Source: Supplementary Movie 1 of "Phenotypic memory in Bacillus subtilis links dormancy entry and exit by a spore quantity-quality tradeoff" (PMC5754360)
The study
The authors follow individual bacteria on gel pads through starvation and later nutrient addition, to test whether a spore's history is related to how it responds to nutrients.

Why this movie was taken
It is the basic life-history recording. Strain BIB1019, grown in rich medium, was moved to an agarose pad of sporulation medium (SM*) and imaged at about 36.5 °C. After 90 h of starvation L-alanine was added and the same position was imaged again. Bright-field is overlaid with two reporters: PspoIIE-gfp (green, promoter activated at the onset of sporulation) and PtrpE*-mCherry (red, promoter active during vegetative growth); overlap can look yellow. Some false-coloured frames inserted before the L-alanine addition label spores by formation time, yellow for earlier and green for later; these colours are not fluorescence. Single panel; printed clock 02:00 to 109:20 h; usual frame interval in the study 20 min. Scale bar 5 µm.

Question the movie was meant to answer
When does each cell in the microcolony form a spore, if it does, and how does each spore respond to L-alanine?

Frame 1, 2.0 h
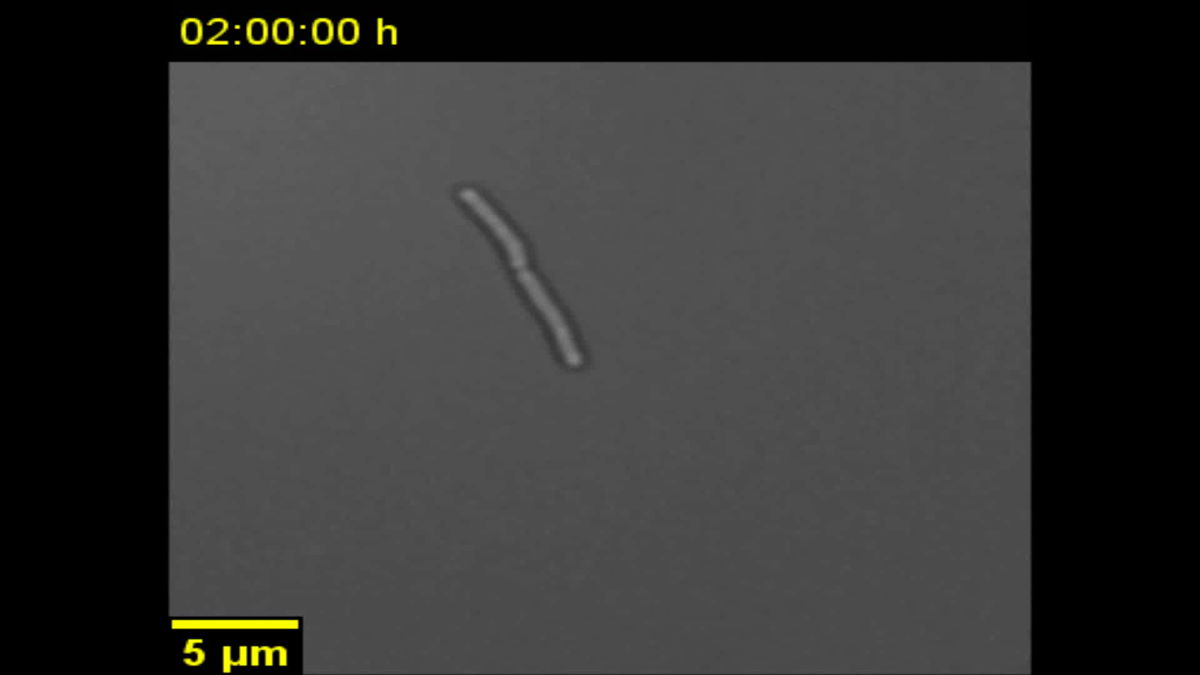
The founders of this microcolony are two sister Bacillus subtilis rods, each about 5 µm long and still joined end to end at a pinched, slightly kinked junction. They have probably just completed a septum without yet separating their shared wall. In B. subtilis, starvation feeds through a phosphorelay to Spo0A; enough Spo0A~P activates genes such as spoIIE, and the cell divides asymmetrically into a forespore and a mother cell. The mother cell engulfs the forespore, builds cortex and coat around it, and finally lyses to release a dehydrated, bright-looking spore. L-alanine can reverse dormancy through the GerA germinant receptor, triggering ion and Ca-DPA release, cortex breakdown and rehydration, and then outgrowth if metabolism resumes.

Because every spore can be traced to this pair, the movie can ask whether the time at which a spore forms relates to its later response to L-alanine.

At 2 h neither cell has visibly begun to sporulate: both are uniform rods without a bright forespore, and PspoIIE-gfp is not detectable. PtrpE*-mCherry is not evident either, so vegetative state is inferred from shape; the reporter may be below the display threshold. One frame cannot show whether they are growing.

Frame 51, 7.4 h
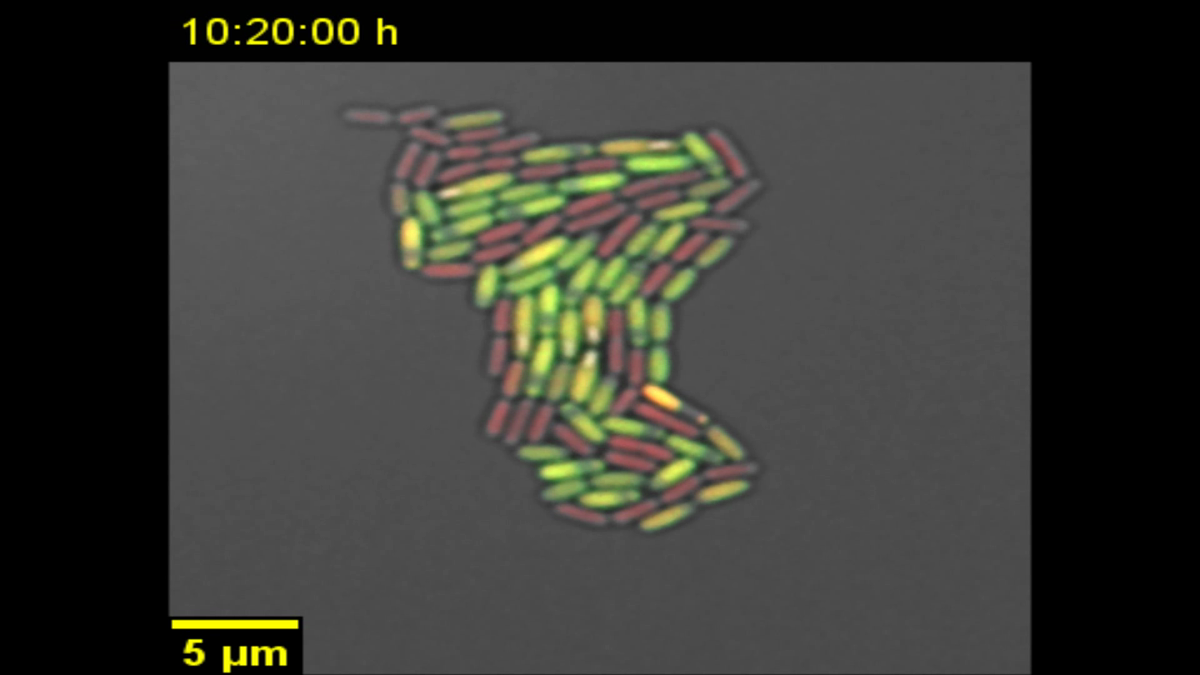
The pair has switched from exponential growth to sporulation, but not all descendants switch together. Growth through 07:20 (printed clock) supports the vegetative reading of the founders: roughly hourly divisions turned them into several dozen packed rods. By 10:20 about a hundred cells, now only about 2 µm long, occupy almost the same area as at 09:00, so the last divisions outpaced elongation, as nutrients presumably ran down.

PspoIIE-gfp first appears in a few scattered cells at 07:20, then brightens and spreads to more than half. Neighbours sharing one pad still differ, probably because Spo0A~P crosses its threshold at different times. Many GFP-positive cells have one dim pole, consistent with a forespore beside a Spo0A-active mother cell, and a few now show whitish polar spots, probably maturing forespores.

PtrpE*-mCherry rises as expansion slows, including in GFP-positive cells; stable protein probably accumulates without dilution, so it does not prove active growth. No released spore is clear yet.

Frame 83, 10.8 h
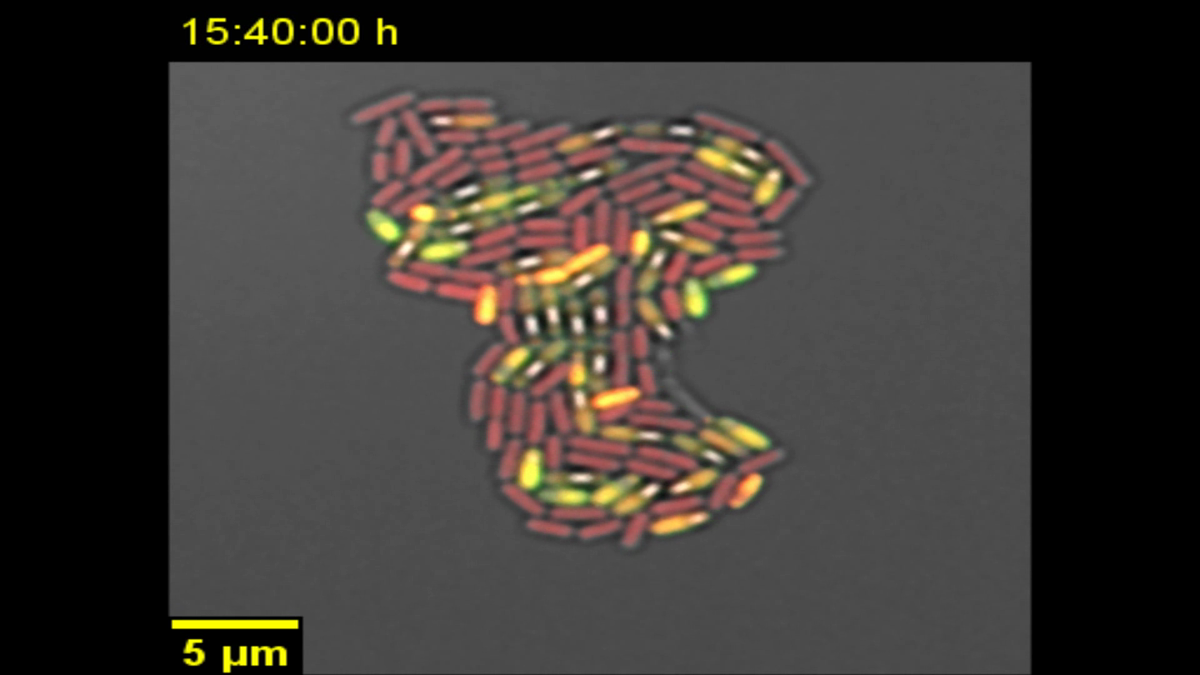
The early sporulators are now completing their spores while the GFP-negative cells keep growing, so one clone holds two diverging programmes. In the narrow waist of the colony, a row of neighbouring cells shows polar spots that sharpen by 12:00 and become strongly refractile by about 14:00; across the colony about 30 forespores are refractile by 15:40. This fits forespores losing water as cortex and coat form and Ca-DPA accumulates. Their mother cells then lose PspoIIE-gfp and mCherry, probably as they run down before lysis. Most spores still lie beside a dim mother-cell remnant, so release is not yet clear.

Cells with PtrpE*-mCherry alone lengthen, divide and push the colony outward, which now supports a vegetative reading for them. Nutrients from dying neighbours may help, though leftover medium could suffice.

GFP-positive cells do not share one fate. Some turn intensely mCherry-bright without a visible spore, and several along the concave edge shrink, then lose their fluorescence between 14:40 and 15:40, leaving pale ghosts. These probably lysed after failed sporulation.

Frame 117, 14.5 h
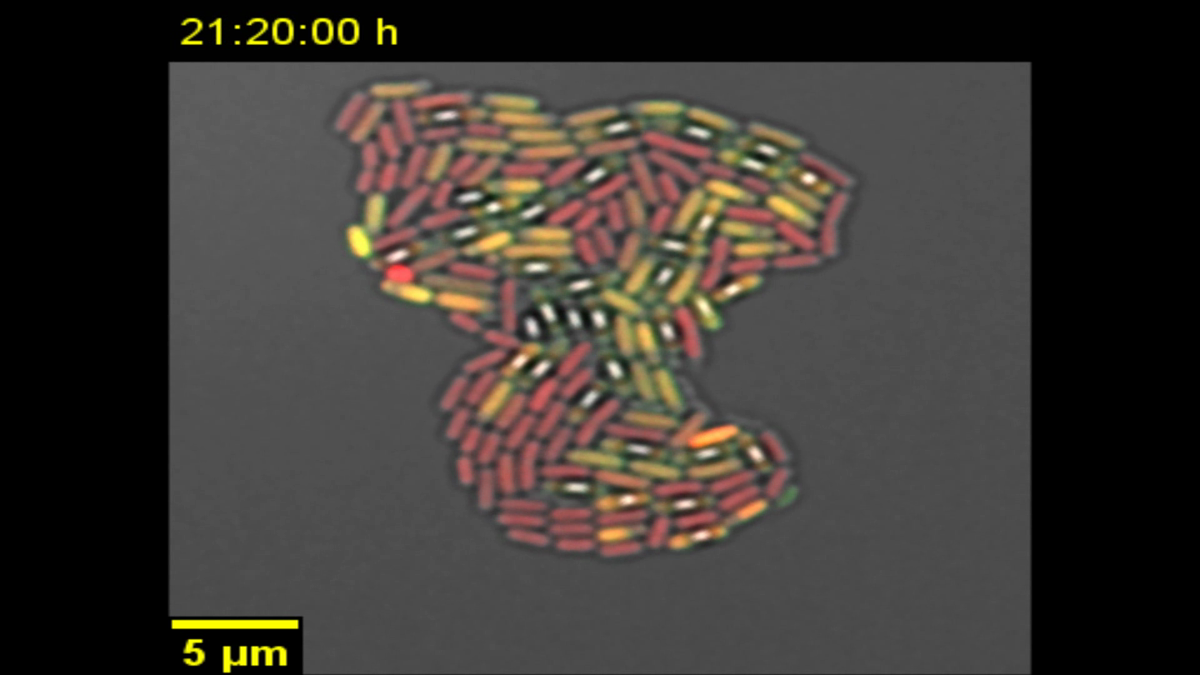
A second wave of sporulation begins among cells that sat out the first. Until about 17:20 the PtrpE*-mCherry-only cells mostly keep dividing and widening both lobes. From 18:40 PspoIIE-gfp rises in groups of them, first in the upper lobe, then beside the waist by 20:20, and across much of the upper lobe by 21:20. These cells have probably exhausted what remained, pushing Spo0A~P past threshold. The grouping suggests shared lineage or local conditions; the lower lobe's outer flank stays largely GFP-negative.

First-wave spores lose their fluorescent mother-cell remnants, most clearly in the waist row, consistent with mother-cell lysis and spore release. Several bright, spore-less cells also collapse: one in the lower lobe is a pale ghost by 17:20, and others lose mCherry shortly before GFP, as their envelopes or proteins presumably fail.

A few bright cells along the lower edge now hold refractile forespores, so intense mCherry does not by itself mean failed sporulation, as my last note might suggest.

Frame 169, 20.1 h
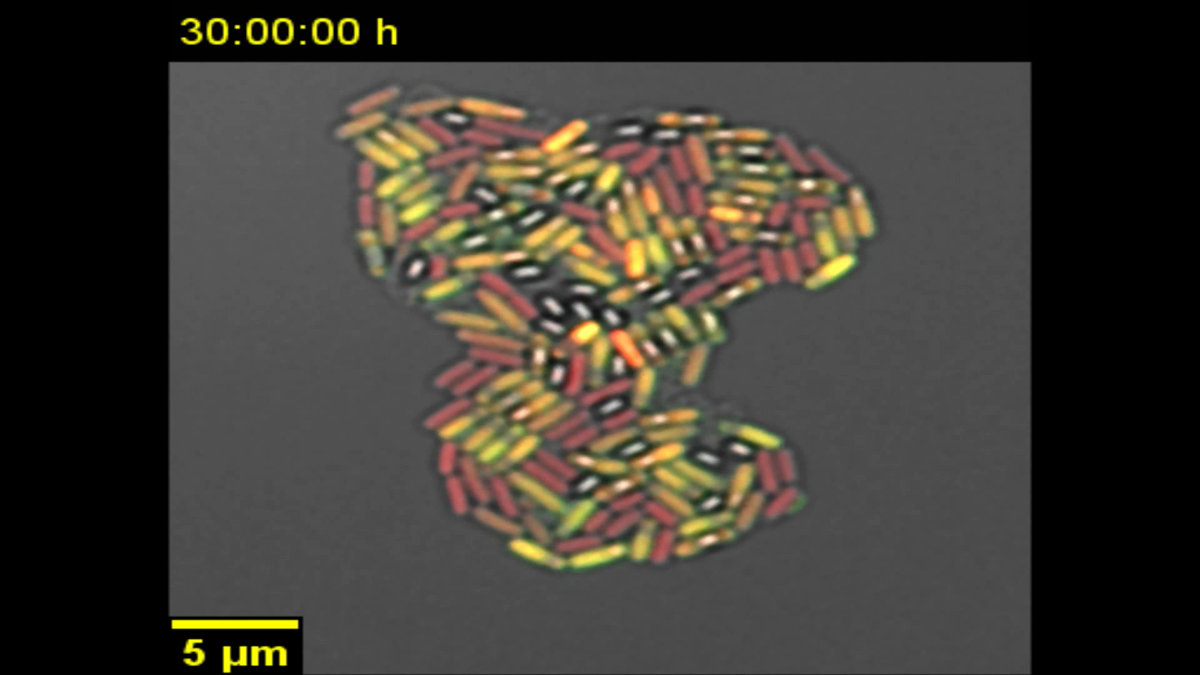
The second wave now reaches most of the colony, and its first members are building spores. PspoIIE-gfp spreads into the lower lobe's outer flank from about 24:00 and is on in roughly half of it by 28:40, so those cells were delayed rather than excluded; patches of mCherry-only cells remain there and in the upper lobe. Small whitish spots sharpen inside GFP-positive cells of the upper lobe from about 25:20 and multiply by 27:20, probably forespores beginning to lose core water; most are still dimmer than first-wave spores.

First-wave spores are increasingly free of their mother cells: the waist row persists without fluorescence, then loses its alignment by 30:00.

Growth and loss now nearly balance. Some mCherry-only rods lengthen beside the waist, but the colony barely expands and gaps open. Along the upper edge, cells become intensely bright or beaded at 25:40, and several are gone by 27:20. A compact mCherry-only cell at 28:40 also vanishes by 30:00, so death is not confined to cells with detectable GFP. Shrinkage may concentrate the reporters before the envelope fails.

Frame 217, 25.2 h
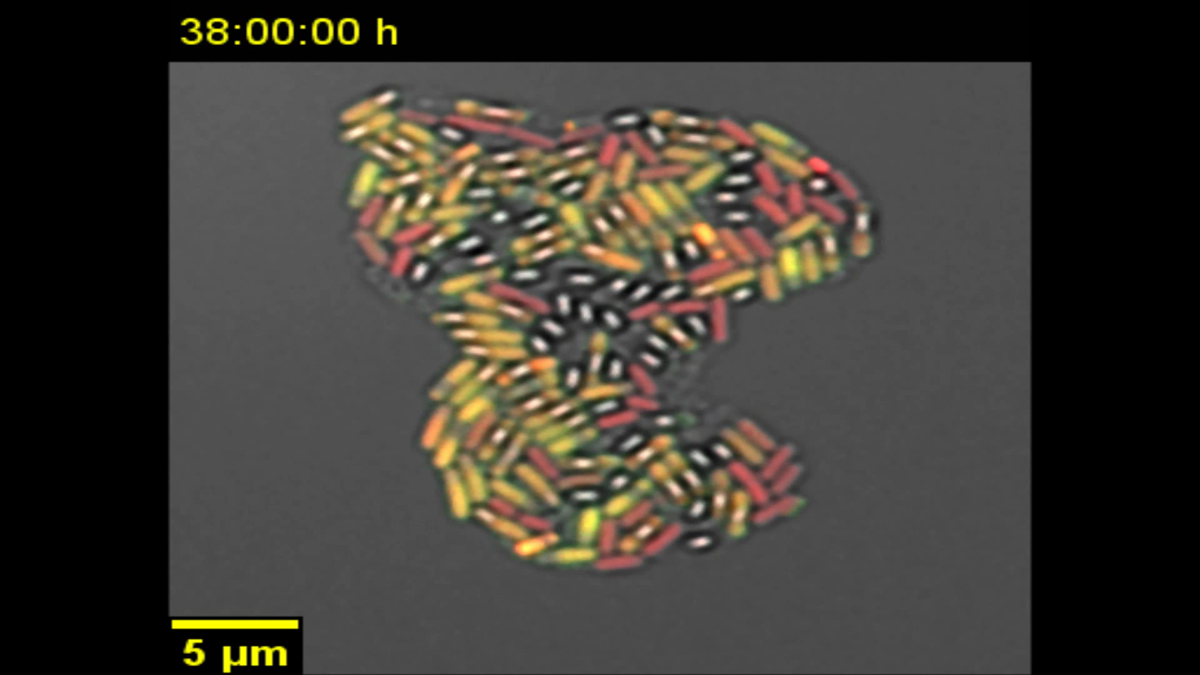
Most of the second wave now moves from commitment to spore building. PspoIIE-gfp reaches most of the lower lobe's outer flank by 34:00, and by 38:00 sharp white forespores stud GFP-positive cells across both lobes, bringing the refractile bodies in the colony to about 80. Cells beside the waist's concave edge are further on: their mother cells lose both reporters, leaving refractile spores, probably through mother-cell lysis.

Spore-less GFP-bright cells keep dying in a repeatable order. Several at the colony margins shift from GFP-dominant to mCherry-dominant brightness and vanish within about 80 minutes; one at the concave edge shortens, shifts by 36:40 and is gone by 38:00. A falling cytoplasmic pH could quench GFP before the envelope fails, since mCherry is less acid-sensitive. This differs from the mCherry-first loss I noted earlier, so the order varies.

Deaths in the waist open a gap ringed by spores. Some mCherry-only rods still lengthen near it and along the upper edge, perhaps feeding on lysate, but the colony's outline barely expands.

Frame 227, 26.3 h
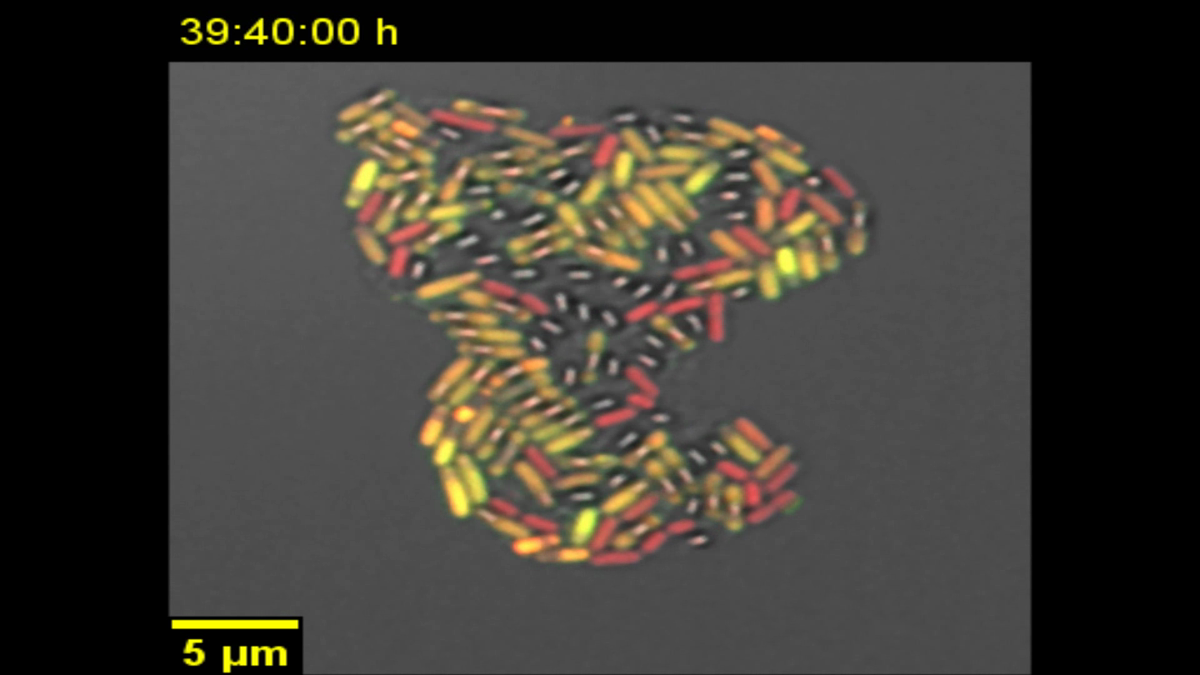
The second wave is still recruiting its last vegetative cells while spore-less members keep dying. At the outer end of the upper lobe and the tip of the lower lobe, a few rods that showed mostly PtrpE*-mCherry now gain PspoIIE-gfp, so Spo0A~P is probably still crossing its threshold there. Other mCherry-only rods, beside the waist and in the upper lobe, resolve into pairs, consistent with completed division; the colony still does not expand.

A GFP-positive cell below the ring of spores repeats the death sequence: it shortens and becomes mCherry-dominant by 38:40, then is gone by 39:40. A bright cell in the upper lobe disappears within 20 minutes, suggesting slow decline followed by abrupt envelope failure. Another in the lower lobe has shortened and brightened, and may follow.

The spores have not germinated: their simultaneous dimming and apparent shrinkage at 39:40 most likely reflect a focus shift. Most second-wave forespores remain inside fluorescent mother cells, so lysis lags refractility.

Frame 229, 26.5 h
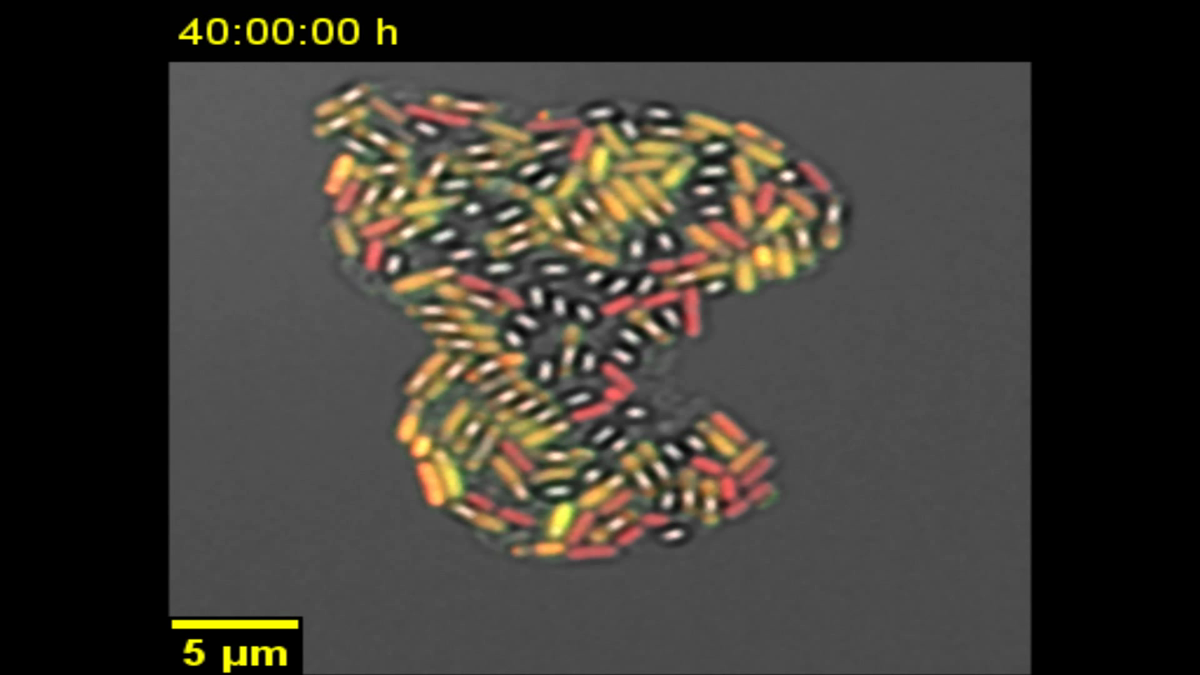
Spore-less members of the second wave are failing cell by cell, and this 20-minute step catches several at different stages. In the lower lobe, a compact, intensely bright cell, probably the one I flagged, disappears, confirming that shortening and brightening can precede death. Another bright cell on the lower edge is also gone. Bright GFP-positive cells at the outer end of the upper lobe and on its lower margin turn toward mCherry dominance. On the lower lobe's flank, one of two side-by-side cells makes the same shift while its partner stays GFP-bright. A change of focus would affect both, so this is probably cell-specific, fitting GFP quenching or loss as internal pH falls.

The spores, released ones and those still in mother cells alike, regain brightness together. This supports a focus shift at 39:40 and shows dormancy holding; the sharper forespores therefore need not be more mature. mCherry-only rods show no clear growth over this short interval.

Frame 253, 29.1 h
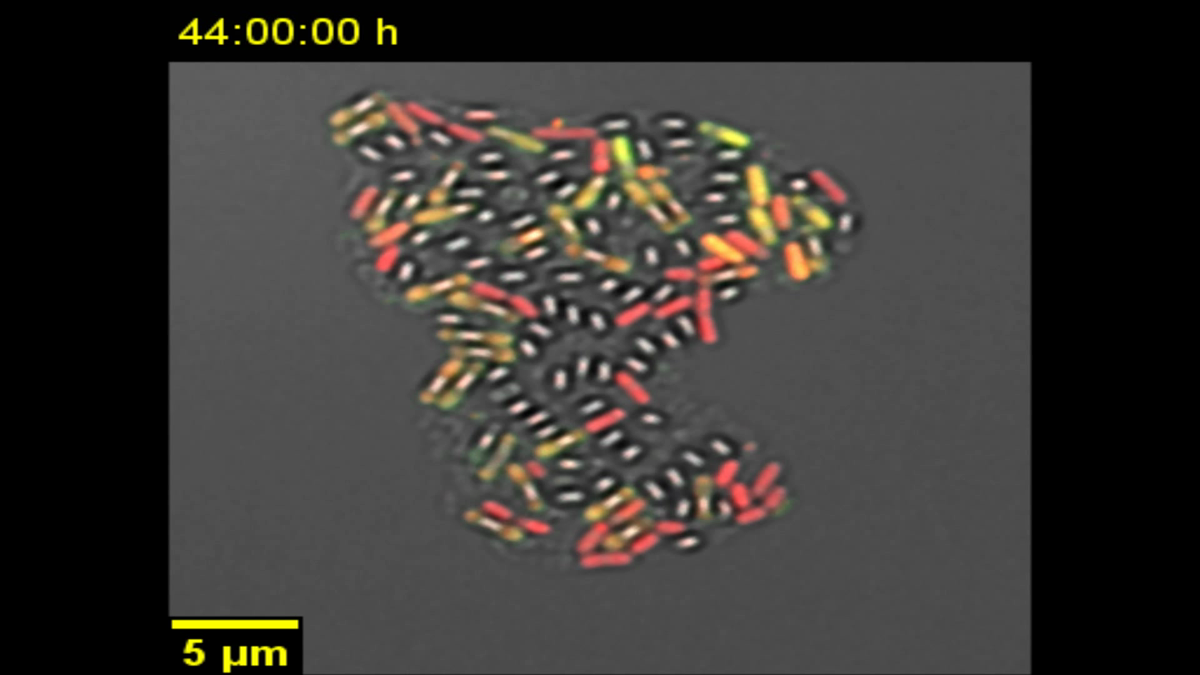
The second wave now reaches its main release phase: its mother cells are emptying in large numbers while their spores stay dormant. Across the upper lobe and the waist, refractile forespores lose the reporter-filled cytoplasm around them and remain bright, as expected after programmed mother-cell lysis. Release is patchy, since the waist's outer flank still holds spores inside fluorescent mother cells.

Spore-less cells die at the same time. The bright row along the lower lobe's outer flank disappears, mostly by 42:40, leaving faint debris. One GFP-bright cell on the lower edge turns mCherry-dominant by 40:40, becomes dim and GFP-dominant at 42:40, and is gone by 43:20. The two loss orders I treated as alternatives can therefore be stages of one death: perhaps acidification quenches GFP, then permeabilisation restores pH while mCherry is lost.

A compact mCherry-only cell in the waist also vanishes by 41:20, but most mCherry-only rods persist with little growth, despite nearby lysis. In the upper lobe, a few cells still brighten in PspoIIE-gfp.

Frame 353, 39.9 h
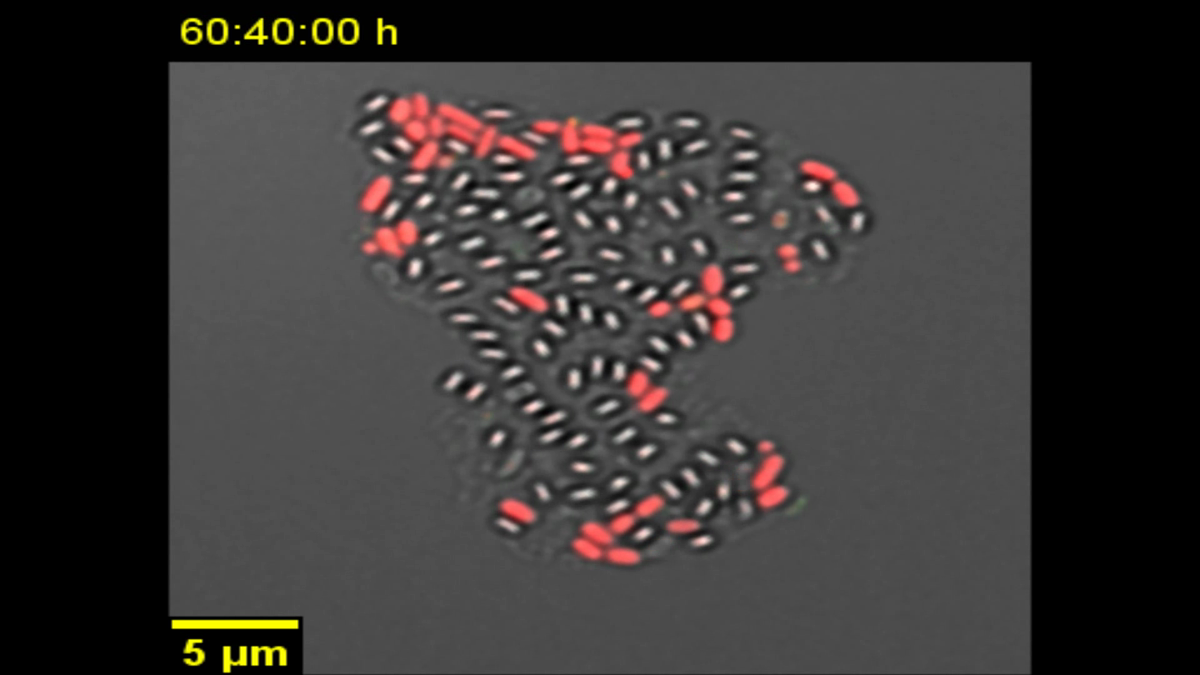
The second wave finishes here, leaving a colony of dormant spores and a minority of mCherry-only cells. Most remaining mother cells lose both reporters by 52:20, including those on the waist's outer flank, and release refractile spores. The outer end of the upper lobe is last, keeping PspoIIE-gfp until about 59:20.

The mCherry-only cells do grow, slowly, as the mother cells lyse, probably on released nutrients; my last note caught only a slow stretch. Along the upper edge they multiply, and at the concave edge rods resolve into shorter, plumper cells, mostly by 52:20. Their PtrpE*-mCherry brightens by about a third by 58:00, as expected if stable protein builds up faster than slow growth dilutes it. Division without matching elongation is known in starved bacteria; the plumpness might reflect weakened walls.

Late commitment can fail: one mCherry-only rod at the outer end gains a little GFP by 52:20, yet is gone by 60:40 without a visible spore. Two other mCherry-only cells, at the waist and near the concave edge, also disappear between 58:00 and 60:40, so avoiding sporulation does not guarantee survival. No general third wave is visible, and the spores stay dormant.

